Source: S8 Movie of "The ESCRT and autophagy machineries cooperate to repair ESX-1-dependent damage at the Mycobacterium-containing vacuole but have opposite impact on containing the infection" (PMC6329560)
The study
The authors use the social amoeba Dictyostelium discoideum, with chemical membrane damage or Mycobacterium marinum infection, to study what the ESCRT and autophagy machineries do when membranes inside the cell are damaged.

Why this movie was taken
It tests lysosome integrity in living, uninfected cells exposed to LLOMe, a lysosome-disrupting compound. Three panels, left to right: wild type (WT), tsg101- (lacks an ESCRT-I component) and atg1- (autophagy mutant). Cells were given two fluid-phase dyes for at least 3 h: 10 kDa Alexa Fluor 647 dextran (red, insensitive to pH, labels endosomal compartments) and 0.5 kDa HPTS (green, a pH sensor quenched below pH 6.5). Spinning-disc confocal time-lapse; LLOMe was added once imaging had begun. The printed clock (hours:minutes:seconds) runs from -00:02:30 to 00:27:00, with zero presumably at LLOMe addition; the interval is about 30 s, inferred from clock and frame count. Scale bar 10 µm.

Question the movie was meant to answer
Do the red and green signals in the labelled compartments change after LLOMe, when, and does this differ among the three genotypes?

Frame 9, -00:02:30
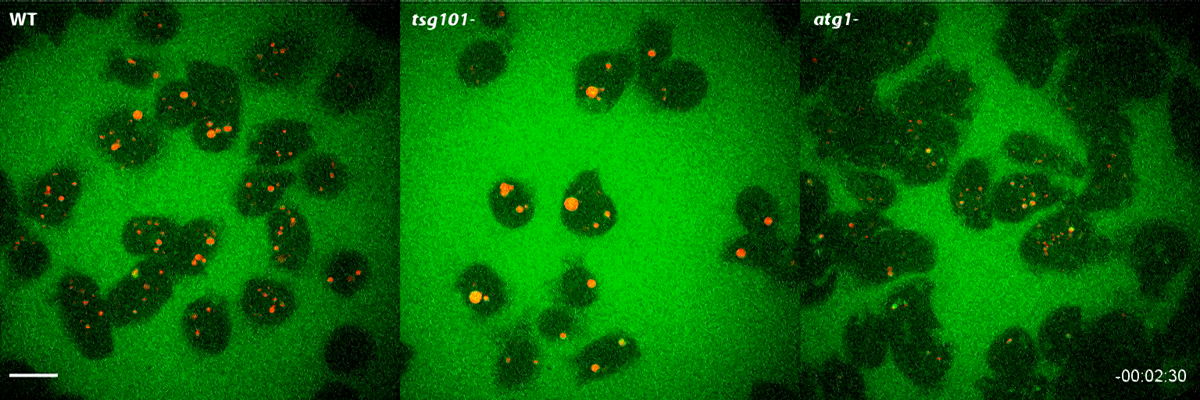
These Dictyostelium amoebae feed by macropinocytosis, gulping medium into vesicles that the V-ATPase acidifies into digestive lysosomes. In this species, the contents later pass to near-neutral postlysosomes and are expelled. The 10 kDa dextran marks these compartments whatever their pH, while HPTS fluoresces appreciably only above about pH 6.5. A proton leak should therefore brighten HPTS inside dextran-positive vesicles, while larger holes could release HPTS, or even dextran, into the cytosol. LLOMe will provide that challenge: in mammalian cells, lysosomal cathepsin C converts it into membrane-disrupting polymers. Comparing WT with cells lacking Tsg101 or Atg1 asks whether ESCRT and autophagy affect how lysosomes withstand or recover from damage.

Before LLOMe, the lysosomes look mostly sealed and acidic. In all three genotypes, dextran is confined to discrete vesicles in which HPTS is mostly quenched, although it shines in the surrounding medium; the dark cytosol indicates that the plasma membrane also excludes it. A few vesicles retain HPTS signal, including some in the atg1- close-up, probably young macropinosomes or neutral postlysosomes. Some tsg101- cells contain notably large vesicles, whereas atg1- vesicles are mostly small and faint, so each strain needs comparing with its own baseline.

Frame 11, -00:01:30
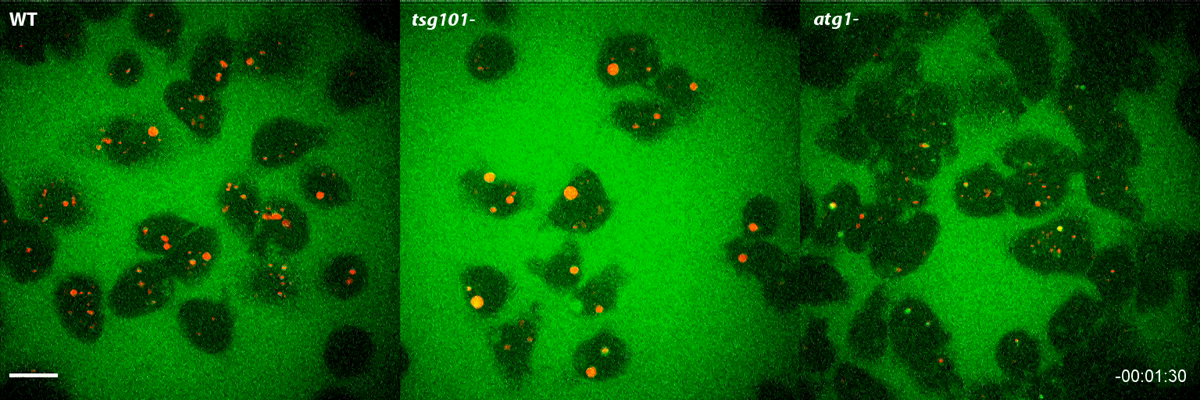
Untreated endocytic traffic continues, and no lysosomal population loses acidity or contents over this minute. Cells of all three strains keep crawling and changing shape while dextran-positive vesicles shuffle inside them, probably along microtubules, and move through the focal plane. Most vesicles still quench HPTS and the cytosol stays dark, so the V-ATPase is probably maintaining the proton gradient and the membranes are holding.

The few HPTS-bright vesicles now look like two classes. Some atg1- puncta show HPTS with little dextran, resembling the medium, where dextran is barely visible; these are probably recent macropinosomes not yet acidified or concentrated by water removal. Others carry both dyes, such as the large vesicle in one tsg101- cell that stays HPTS-positive throughout, and fit neutral postlysosomes better, though Tsg101 loss might itself disturb maturation. Individual vesicles therefore vary before LLOMe, so damage should appear as a shift across many vesicles within each strain.

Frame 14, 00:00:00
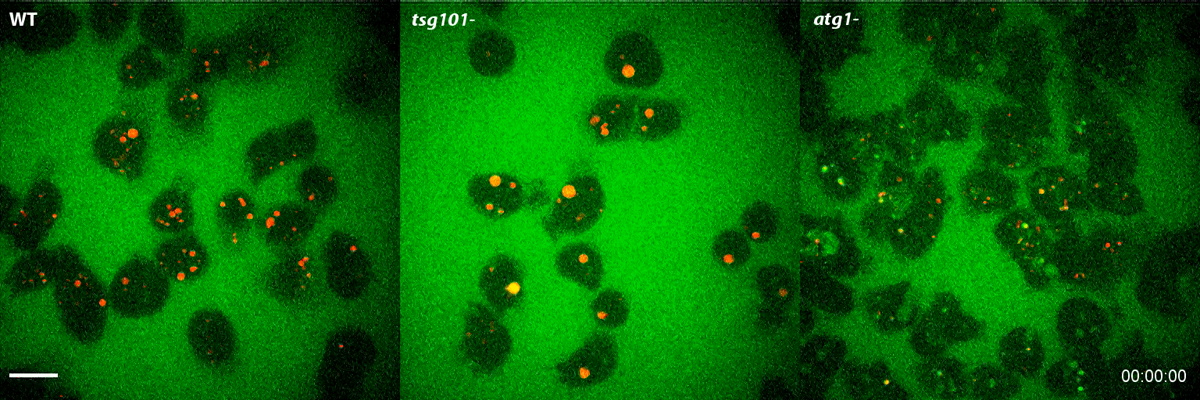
The first departure from baseline appears in the atg1- cells, in the last half-minute up to the nominal addition of LLOMe. Several cells now contain extra HPTS-bright puncta. Many have little dextran, and some show both dyes, while one cell at the edge of the group holds a rounded cluster of HPTS-bright compartments. The rise is modest, and neighbouring vesicles still quench HPTS, so any loss of acidity is partial.

If LLOMe arrived just before this frame, these may be the first vesicles to leak protons. The dextran-poor ones could also be fresh macropinosomes, and adding liquid could have shifted the focus, so one frame cannot settle it.

WT lysosomes remain dextran-rich and quenched. Most tsg101- vesicles also hold their baseline, although the large HPTS-positive one has become brighter in HPTS, probably still within individual variation. The cytosol in all three strains shows no clear spread of either dye, so there is no sign yet of large-scale rupture.

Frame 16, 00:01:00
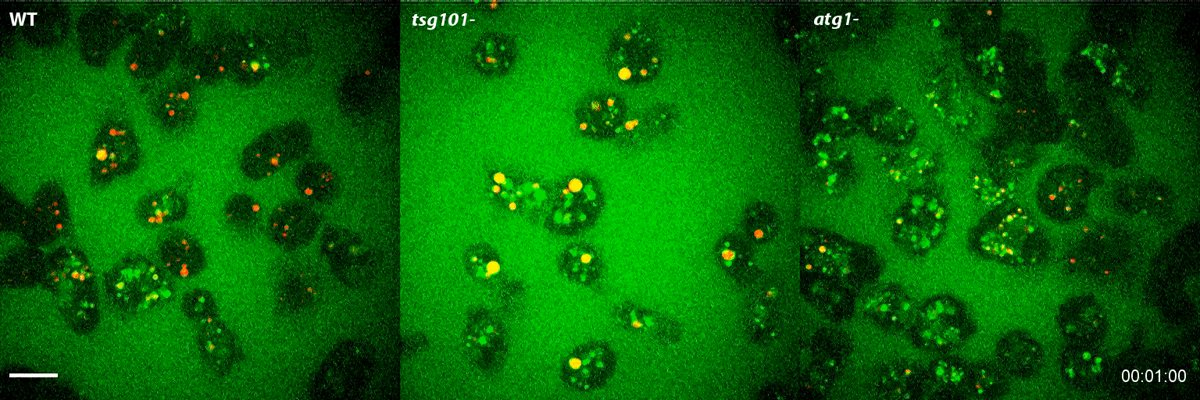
LLOMe now appears to be collapsing the lysosomal proton gradient, and the mutants respond faster. In tsg101-, the large dextran-rich vesicles gain HPTS in most cells by 30 s, and dextran-poor puncta join them by 1 min. In atg1-, HPTS lights up many vesicles of some cells by 30 s and of most cells by 1 min. WT lags: the population is unchanged at 30 s apart from one faintly responding cell, and only by 1 min does HPTS rise about 1.5-fold against dextran, the gain tsg101- made in 30 s. Many WT cells still quench it. Neighbours differ, but vesicles within a responding cell switch within tens of seconds, so the trigger is probably cell-wide.

The large tsg101- vesicles keep their dextran, which fits a proton leak through small lesions. LLOMe's weak-base amine could also contribute by buffering the lumen. Many other HPTS-bright vesicles carry little dextran and had been invisible; most are probably unmasked acidic compartments, too many to be new macropinosomes, so the extra atg1- puncta at time zero were probably the start of this response. The cytosol stays dark, so mass release is not evident, and whether WT repairs or merely resists damage remains open.

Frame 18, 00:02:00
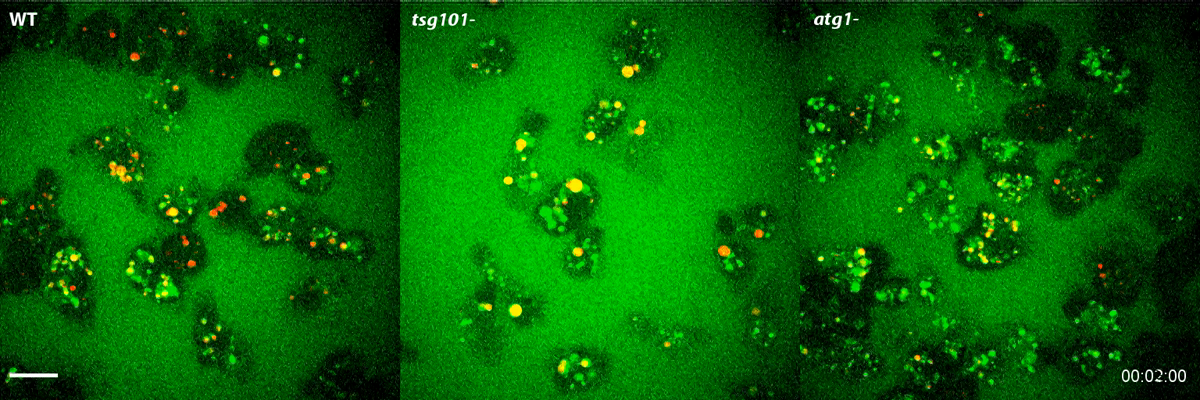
WT lysosomes are now losing acidity too, so much of the earlier gap between genotypes looks like a delay rather than full resistance. HPTS relative to dextran has risen about 1.8-fold across the WT cells. Several WT cells whose dextran-rich vesicles quenched HPTS at 1 min show HPTS-bright vesicles by 1.5 min and keep them at 2 min. Their immediate neighbours, including two touching responders, still quench it. Each cell therefore switches over tens of seconds but starts at its own time, perhaps because uptake or processing of LLOMe varies.

The tsg101- vesicles hold their gain, while HPTS-bright compartments in atg1- are still multiplying, covering about half as much area again as at 1 min; a few atg1- cells remain largely quenched. No responding population clearly re-acidifies, so successful repair is not yet visible in any strain.

Dextran stays in discrete vesicles, which still favours a proton leak or buffering over gross rupture. Some atg1- and tsg101- cells lose their dark outline, but they probably spread thinly or left the focal plane, as their HPTS-bright vesicles remain distinct; slight HPTS leakage into the cytosol cannot be excluded.

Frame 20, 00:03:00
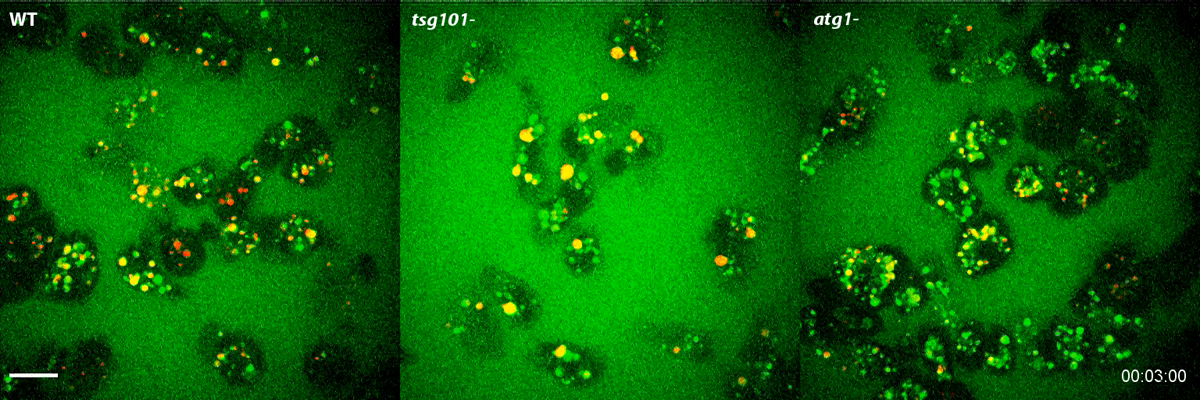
WT lysosomes are still losing acidity cell by cell, which supports a staggered onset. The large WT cell that held only small, quenched dextran vesicles at 2 min has HPTS-bright compartments by 2.5 min and more by 3 min. Two nearby cells, one touching a long-standing responder, still quench HPTS. They may have taken up or processed less LLOMe, or may be offsetting the leak with V-ATPase pumping.

The dextran compartments are changing as well. The vesicle area carrying dextran has doubled in WT and more than tripled in atg1- since 1 min, with a smaller gain in tsg101-. Swelling, fusion that passes dextran to dextran-poor vesicles, or more vesicles entering the focal plane as cells round up could each contribute. The dextran remains vesicular, so the membranes still retain a 10 kDa polymer. Most tsg101- and atg1- cells stay HPTS-bright with no clear re-acidification, and several atg1- cells look rounder, perhaps from stress.

A WT cell beside the quenched pair has lost its dark outline, its vesicles now lying in signal close to that of the medium. As in the mutant cells that did this, it may have thinned or shifted in focus, but HPTS entry through a damaged plasma membrane is possible.

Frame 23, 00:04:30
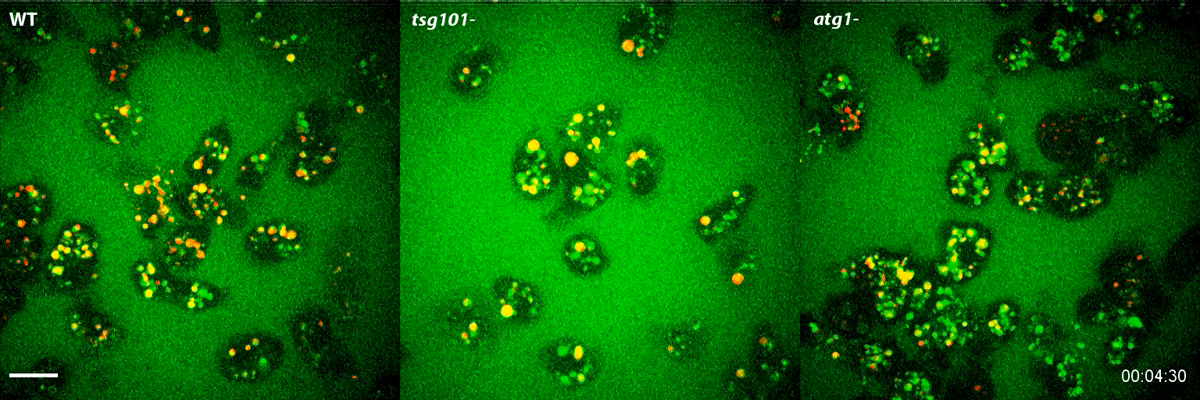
The last clearly quenched WT cell in the central group now loses its lysosomal acidity, so its earlier resistance was a delay. Its dextran-rich vesicles keep HPTS dark until 4 min, then several gain HPTS together by 4.5 min, while the touching responder stays bright throughout. That abrupt, cell-wide switch fits a threshold, perhaps when LLOMe-driven leak outpaces V-ATPase pumping. Dextran remains in discrete vesicles, so the lesions still look small.

The nearby WT cell that had lost its dark outline shows dark cytosol again between its vesicles, so thinning or a focus shift now explains it better than HPTS entry through a damaged plasma membrane.

Most tsg101- and atg1- lysosomes stay HPTS-bright, though a few atg1- cells still hold quenched vesicles. In some WT responders dextran now weighs more against HPTS, which could be early re-acidification, but vesicles moving through focus could produce the same shift, so repair is not yet established.

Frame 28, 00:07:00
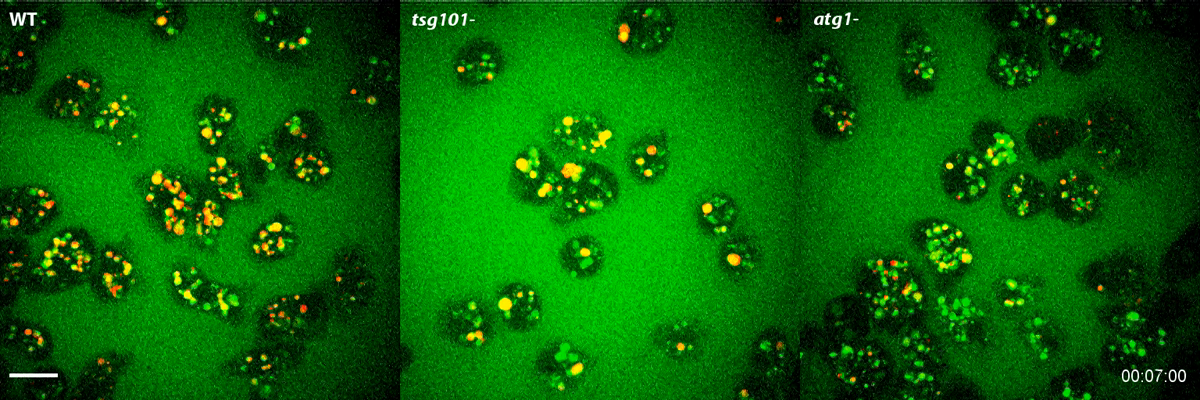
Lysosomes in all three strains now mostly sit at a neutralized plateau after the fast loss of acidity. Most cells keep HPTS-bright vesicles through 7 min, so proton leak or buffering still outweighs V-ATPase pumping. The staggered WT response is not quite over: outside the central group, one cell holds mostly quenched, dextran-rich vesicles until about 5.5 min, then gains only weak, patchy HPTS signal, while its neighbour stays bright. A slower leak or stronger pumping could explain this partial response. One small atg1- cell keeps only quenched, dextran-positive vesicles throughout, so it does not join the response at all; they merely dim at 7 min, when dextran fades across that panel, probably from a focus shift.

Dextran keeps spreading through the endocytic compartments: its vesicle area in WT is now about four times that before LLOMe, and many once dextran-poor HPTS vesicles carry both dyes. Fusion and osmotic swelling are plausible, though rounding cells also bring more vesicles into focus. Large vesicles still retain dextran and the cytosol stays dark, arguing against gross rupture. One crowded atg1- cell looks more dextran-weighted but mixed, so re-acidification there is unproven.

Several elongated WT and tsg101- cells have rounded up, so the shape change seen earlier in atg1- is shared and probably reflects general stress.

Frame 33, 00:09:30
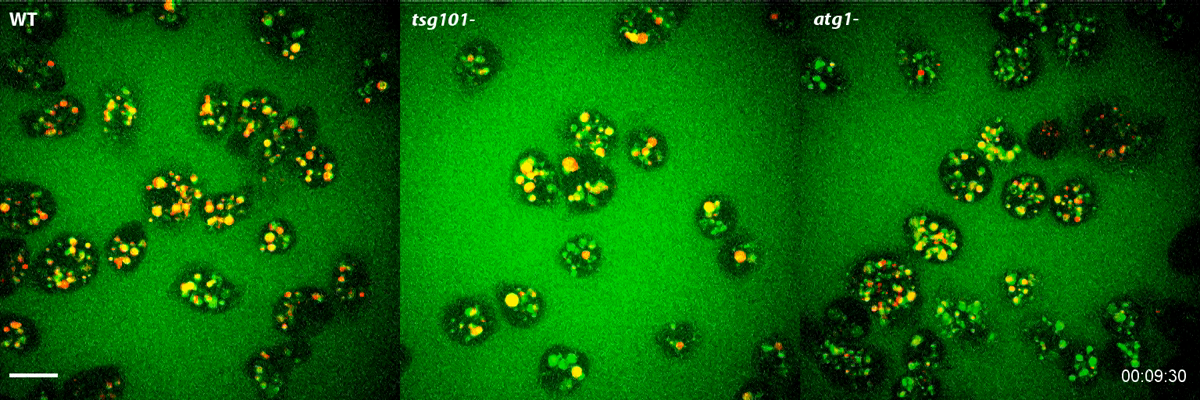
The neutralized plateau persists, with lysosomes in most cells of all three strains still too leaky or buffered to restore a strongly acidic lumen. Some WT vesicles look dextran-dominant, but their balance with HPTS fluctuates from one half-minute to the next, and a nearby WT cell stays strongly HPTS-bright throughout. Recovery is therefore not yet established. Large tsg101- vesicles keep both dyes, again favouring small lesions over rupture.

The clearest exceptions are in atg1-. The small cell that never gained HPTS shows its dextran-positive, quenched vesicles clearly again from 7.5 min. They were quenched before they dimmed at 7 min, so they look like lysosomes that never lost acidity rather than repaired ones, perhaps because this cell took up or processed little LLOMe. Its spread neighbour holds a mixture of quenched and HPTS-positive puncta. The crowded atg1- cell also contains more quenched puncta among HPTS-bright ones, possibly partial re-acidification.

WT cells still crawl: one leaves the central group for a neighbouring cluster, and another briefly elongates before rounding. Their cytoskeleton and energy supply evidently still work, whereas tsg101- cells stay round and barely move in this interval.

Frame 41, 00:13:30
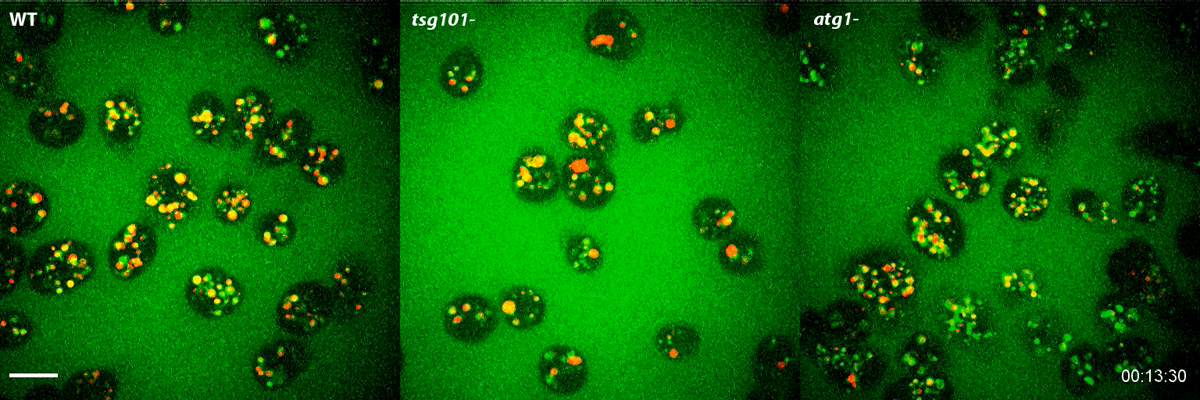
The tsg101- lysosomes now lose HPTS signal relative to dextran, the first sustained shift since the plateau began. The change starts near 11 min and is sharp: by 13 min HPTS per dextran has fallen about a fifth, in large vesicles turning dextran-dominant and in dextran-poor puncta fading alike. Nearly all cells change within a minute or two of each other, which suggests a shared cause such as declining LLOMe, a guess. Re-acidification would do this, so Tsg101 may not be essential for partial recovery. But lysosomes permeabilized by LLOMe are known to pass protons and molecules below 10 kDa (PMC10181826), so HPTS could instead seep out while dextran stays; these two signals alone cannot separate them. Some tsg101- vesicles keep both dyes.

WT lysosomes remain mixed, without a comparable shift. Most atg1- vesicles stay HPTS-bright, and the crowded cell's balance fluctuates without a lasting direction. The small atg1- cell keeps its vesicles quenched while spreading and elongating, then becomes faint as it moves off and thins. Having shown no HPTS rise, it has probably held its acidity throughout.

One tsg101- cell beside the central cluster extends a protrusion, then rounds again, so that strain can still move.

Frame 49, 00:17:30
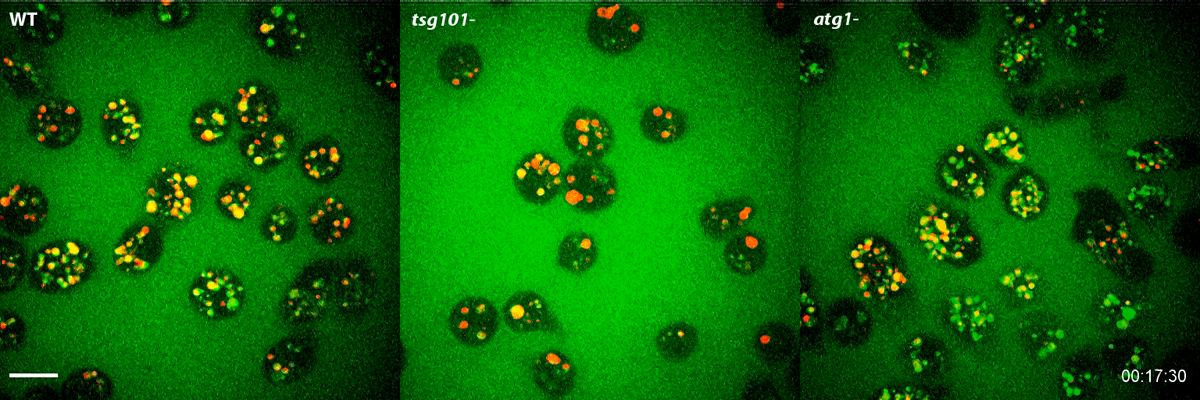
The loss of HPTS relative to dextran deepens through the tsg101- lysosomes, slowing after its sharp start. By about 16.5-17.5 min the population is back near its pre-LLOMe balance, and HPTS-bright compartments cover less than half the area they did at 13 min. A few, including one large vesicle, still carry both dyes. Re-acidification remains possible, but fading of the HPTS-rich puncta also fits slow HPTS seepage through unrepaired small lesions. The cytosol does not brighten as the vesicles dim, so leakage gains no direct support, though a small release diluted through the cell or lost from it could escape notice.

WT lysosomes stay mixed, and most atg1- lysosomes stay HPTS-bright, so neither shows a comparable population shift. One large atg1- cell, crawling with broad vesicle-free lobes, keeps many dextran-dominant vesicles throughout, so lysosomal acidity and motility can persist together. A smaller atg1- neighbour rounds up, loses its dark outline and disappears by 15.5 min. It could have lysed, but thinning or leaving focus is equally plausible.

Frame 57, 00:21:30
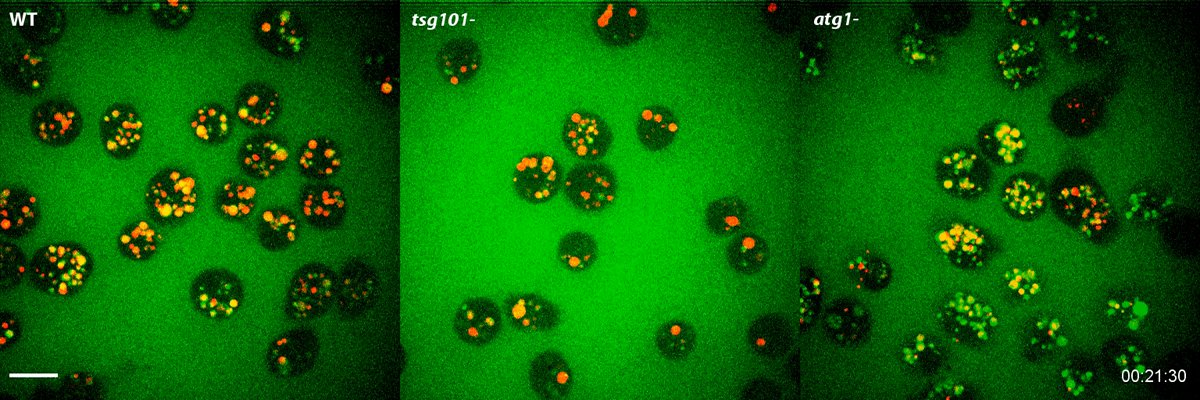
WT lysosomes now join the shift toward dextran-dominant signal, about 7 min after tsg101-. Most of the WT cells change together between about 18 and 20.5 min, when HPTS relative to dextran falls by about a fifth and stays low through 21.5 min. This near-synchrony contrasts with the staggered onset and is too abrupt for gradual bleaching. With ESCRT and autophagy intact, resealing and renewed V-ATPase pumping are plausible: in WT Dictyostelium given LLOMe, an acid-accumulating dye lost from lysosomes returned to its initial level within about 25 min (PMC10181826). HPTS seepage would still look similar here. Some WT cells remain mixed.

Most tsg101- vesicles stay dextran-dominant, though one central cell still holds many dual-label puncta. The cytosol in WT and tsg101- shows no rise in HPTS, so the leak explanation gains no support.

Most atg1- lysosomes stay HPTS-bright, suggesting that recovery is slower without Atg1. The exceptions persist: the large motile cell keeps mainly dextran-dominant vesicles, and an elongated cell with sparse quenched puncta, probably the one that never gained HPTS, contracts into a compact shape. The crowded atg1- cell loses most of its bright vesicles from view between 20 and 21 min, probably by shifting focus, though expulsion or lysis is possible.

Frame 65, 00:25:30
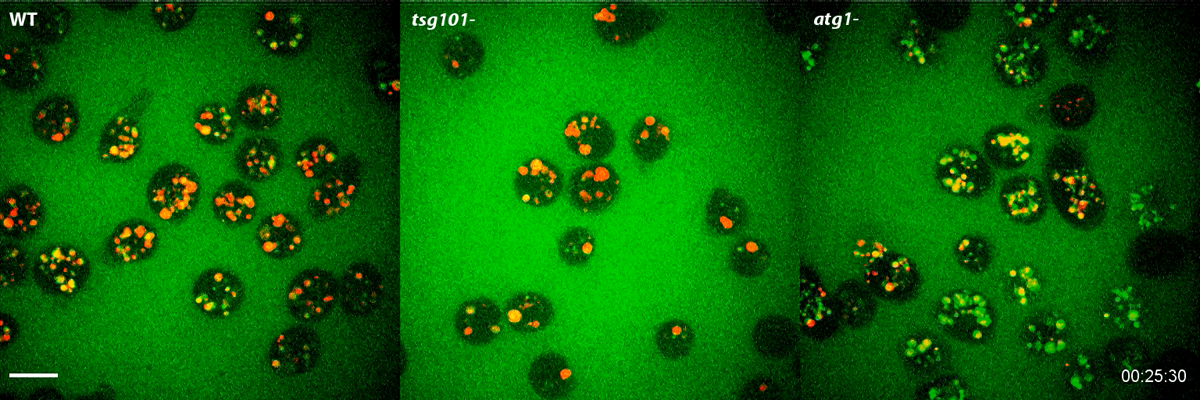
Lysosomes in tsg101- and WT cells stay shifted toward dextran, and the tsg101- shift now reaches the central cell that had held many dual-label puncta. By 25.5 min that cell shows mostly larger, dextran-dominant vesicles. Its neighbour also gains larger vesicles from about 23.5 min, perhaps by fusion or by movement into focus. Retained dextran with low HPTS still fits either re-acidification or slow HPTS seepage. A few WT cells remain mixed.

Most atg1- lysosomes stay HPTS-bright, so this strain still lags. A dextran-poor, HPTS-filled vacuole about 3 µm across vanishes from one atg1- cell within 30 s, near 22 min, while its smaller vesicles remain; expulsion, collapse or loss of focus could explain this. Another atg1- cell progressively loses its bright cluster, elongates near 24 min and ends small with few vesicles; departure from focus or expulsion is more plausible than repair. The crowded cell that had lost its bright vesicles expands and shows dual-label vesicles again, so a shift in focal slice explains that loss better than lysis. The compact cell with sparse puncta still quenches HPTS in them.

A WT cell extends a long protrusion from 23.5 min, and the large atg1- cell pushes out a vesicle-free lobe, so damage has not abolished actin-driven motility.

